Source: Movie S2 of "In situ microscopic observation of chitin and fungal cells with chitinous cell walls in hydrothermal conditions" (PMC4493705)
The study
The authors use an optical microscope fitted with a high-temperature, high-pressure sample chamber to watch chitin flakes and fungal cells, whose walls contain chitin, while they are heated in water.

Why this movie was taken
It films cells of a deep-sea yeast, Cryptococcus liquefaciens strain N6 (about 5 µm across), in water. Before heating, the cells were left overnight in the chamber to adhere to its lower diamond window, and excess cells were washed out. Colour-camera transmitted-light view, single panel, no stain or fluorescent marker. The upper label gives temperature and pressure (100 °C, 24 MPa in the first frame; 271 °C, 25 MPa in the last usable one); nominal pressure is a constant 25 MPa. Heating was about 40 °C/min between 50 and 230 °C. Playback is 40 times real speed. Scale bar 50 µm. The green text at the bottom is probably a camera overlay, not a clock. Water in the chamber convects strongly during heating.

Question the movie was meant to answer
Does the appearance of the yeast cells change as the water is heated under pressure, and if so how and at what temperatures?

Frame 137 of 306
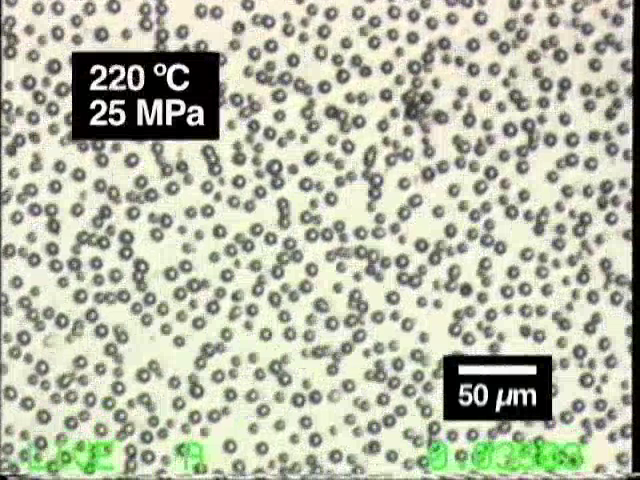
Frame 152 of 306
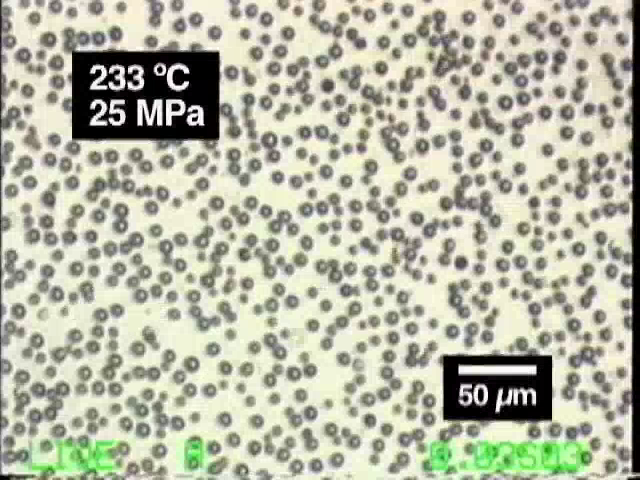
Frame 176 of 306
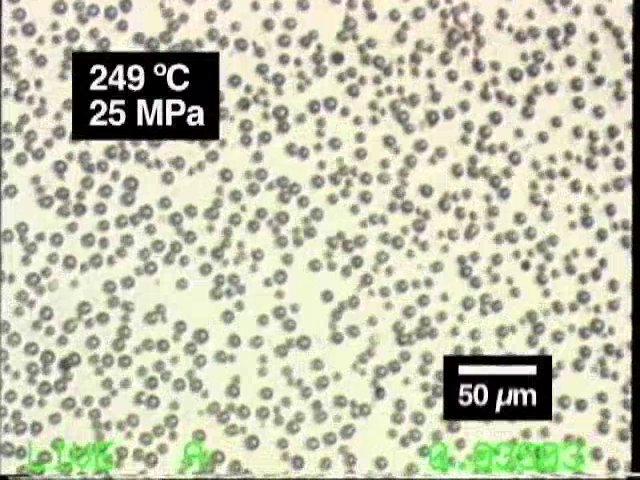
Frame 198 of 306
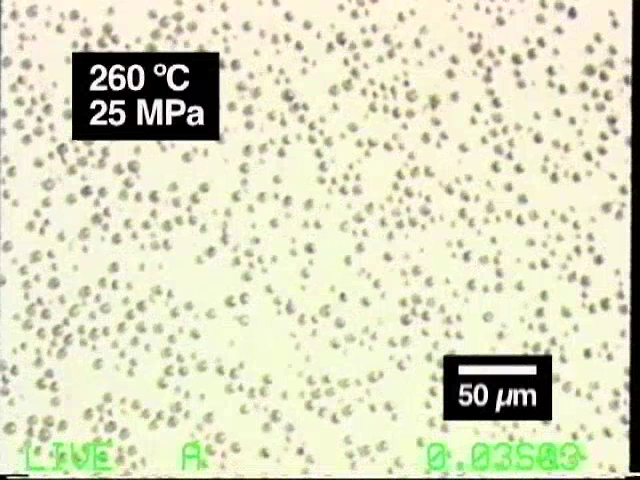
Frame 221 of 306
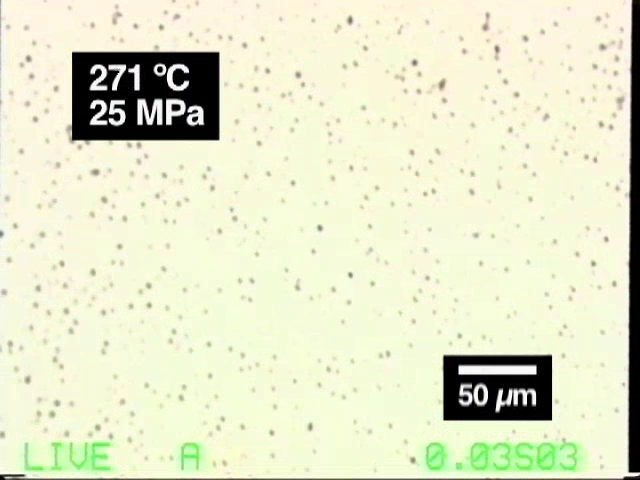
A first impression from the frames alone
Evenly spaced yeast bodies lose their spacing, glide on the diamond and line up in contact before and while they fade. Seen: bodies start about 10 µm apart and keep their neighbours through most of the ramp. From about 242 °C they shift individually and touch, and clear spaces widen with bodies lined along their edges. At 252 to 259 °C the arrangement is largely rebuilt without a fall in number. They therefore lose lateral grip and mutual spacing without leaving the window. Known: this species makes a polysaccharide capsule, and amorphous polysaccharides hydrolyse before crystalline chitin. Inference: loss of a capsule or charged surface layer removes both tether and spacer, exposing stickier walls. Sweeping by near-window flow, or attraction along gradients of material leaking from neighbours, are alternatives. Much of the earlier rise in contacts came from settling loose cells, so only the later gliding is strong evidence.

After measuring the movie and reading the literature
Re-stuck yeast cells slide together, then stop
In the one available film, about half the tracked yeast cells that had stuck back onto a diamond window near 230 °C slid slowly in one shared direction between about 245 and 259 °C, then almost all stopped within seconds while still shrinking; why they slid is not tested.

What was not tested comes first. There is one film of this yeast, the water flow was not tracked, and no treatment alters the cell surface. The late motion is therefore seen, and its cause is inferred.

The cells begin as an evenly spaced layer. Typical neighbours sit about 10.7 µm apart and very few are closer than 7.4 µm, although each cell is only about 5 µm across. Something unseen may have kept them apart. A capsule is one guess, because another strain of this species makes a large one, but nothing in the film shows it.

Most of that spacing rule is lost early. Between about 195 and 227 °C some cells come off and move, and the closest separations fall to about 5.8 µm, a result that holds at three detection thresholds. This is the detachment the authors describe. The layer then stays quiet from about 228 to 243 °C, matching their re-adhesion near 230 °C.

The second episode is real. Moving cells rise from 16 of 482 tracked to 235 of 437, and 231 of those 235 go within 90° of one direction. Over the next eight frames only 29 of 399 move. The sliding is slow, about half a micrometre per second, and it ends near 259 °C while the bodies are still shrinking.

Some of the original description does not stand. Lining up does not exceed chance, most neighbours are not touching, and no movement toward neighbours is detected. The late rise in close pairs is present by frame 184 at every threshold but does not last at the strictest one. Fading bodies make late counts unsafe.

One shared direction, with moving and still cells side by side, argues for a common push acting on unequal grip. Slow flow is the likeliest push. Against it, fast-swept bodies are clear in the first episode and absent in the second, so flow late is not shown. Sliding on a slightly tilted window remains possible. Cells are not fully independent either: close neighbours move partly together. Whether grip weakened or the push grew, and whether the stop was sticking or slack water, stay open.

The paper reports the first episode and the shrinkage. Its Figure S3 pictures the later rearrangement without comment. What remains as new is the measured second glide and its abrupt end, an ordinary kind of event in an unusual setting. Beads and capsule-free cells on the same ramp, with a flow tracer, would decide.

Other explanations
1. Stronger flow with unchanged grip, 0.3. For: heating slows above 250 °C, so convection may change; the stop could be a fall in flow. Against: little motion at 230-243 °C, no fast-moving bodies late.
2. Sliding downhill on a slightly tilted lower window, 0.12. For: one direction, slow, no fast sweep. Against: none measured; tilt is unknown. The similar direction of the first sweep does not exclude it.
3. Drift along a sideways temperature gradient, 0.05; not testable here.
4. Attraction along gradients of leaking material or sticky capture, 0.07. Against: no detectable motion toward nearest neighbour or local centroid, but errors of 0.2-0.5 px leave a weak pull possible.
5. Contracting network between cells, 0.1. For: short-range co-motion. Against: one shared direction, no convergence.
6. Refocus or drift artefact, under 0.03. Common drift was removed using intermixed stationary bodies. A blurred frame near 76 did give false shared motion at windows 68-84, so such artefacts can occur; the late motion persists over more than 20 frames.
Flow and grip estimates overlap and do not sum to one.

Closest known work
Nearest: PMC4493705 (opened, source): same film; reports detachment near 200 °C, sweeping and re-adhesion near 230 °C, and pictures the 250-260 °C rearrangement without comment. Left as new: the measured second glide at about 245-259 °C, its single direction, its abrupt end, and the earlier fall in closest spacing.
PMC3257238 (opened, passages): C. liquefaciens strain Car17 makes a large capsule (5.1±1.2 µm radius in minimal medium) with negative zeta potential; makes a spacer plausible, but different strain and medium, no heating.
PMC12074233 and PMC9403630 (opened, passages): live cells detach collectively from a mildly warmed chip, convection considered; lift-off rather than dead cells gliding in hot compressed water.
PMC7679087 (abstract seen, not opened): strain N6 renamed Naganishia liquefaciens. PMC5349612, PMC7013535 (abstracts seen, not opened): cells rolling under shear through adhesion bonds.

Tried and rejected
Independent flow probe from unlinked bodies: finds the first sweep, finds nothing in the late glide. Threshold test: late close-pair rise weakens at strict thresholds, early spacing fall and moving counts do not. Lining up: not above random hard discs. Attraction: no detectable signal. Blocking by a body ahead: none. Contrast dependence of motion: weak. Windows 68-84: blurred-frame artefact. Static label-edge detections appear as arrows in a check and were masked later. Shuffled-displacement test ignores excluded volume, so it does not test attraction. Frame 1 close pairs not used because the rings look different.

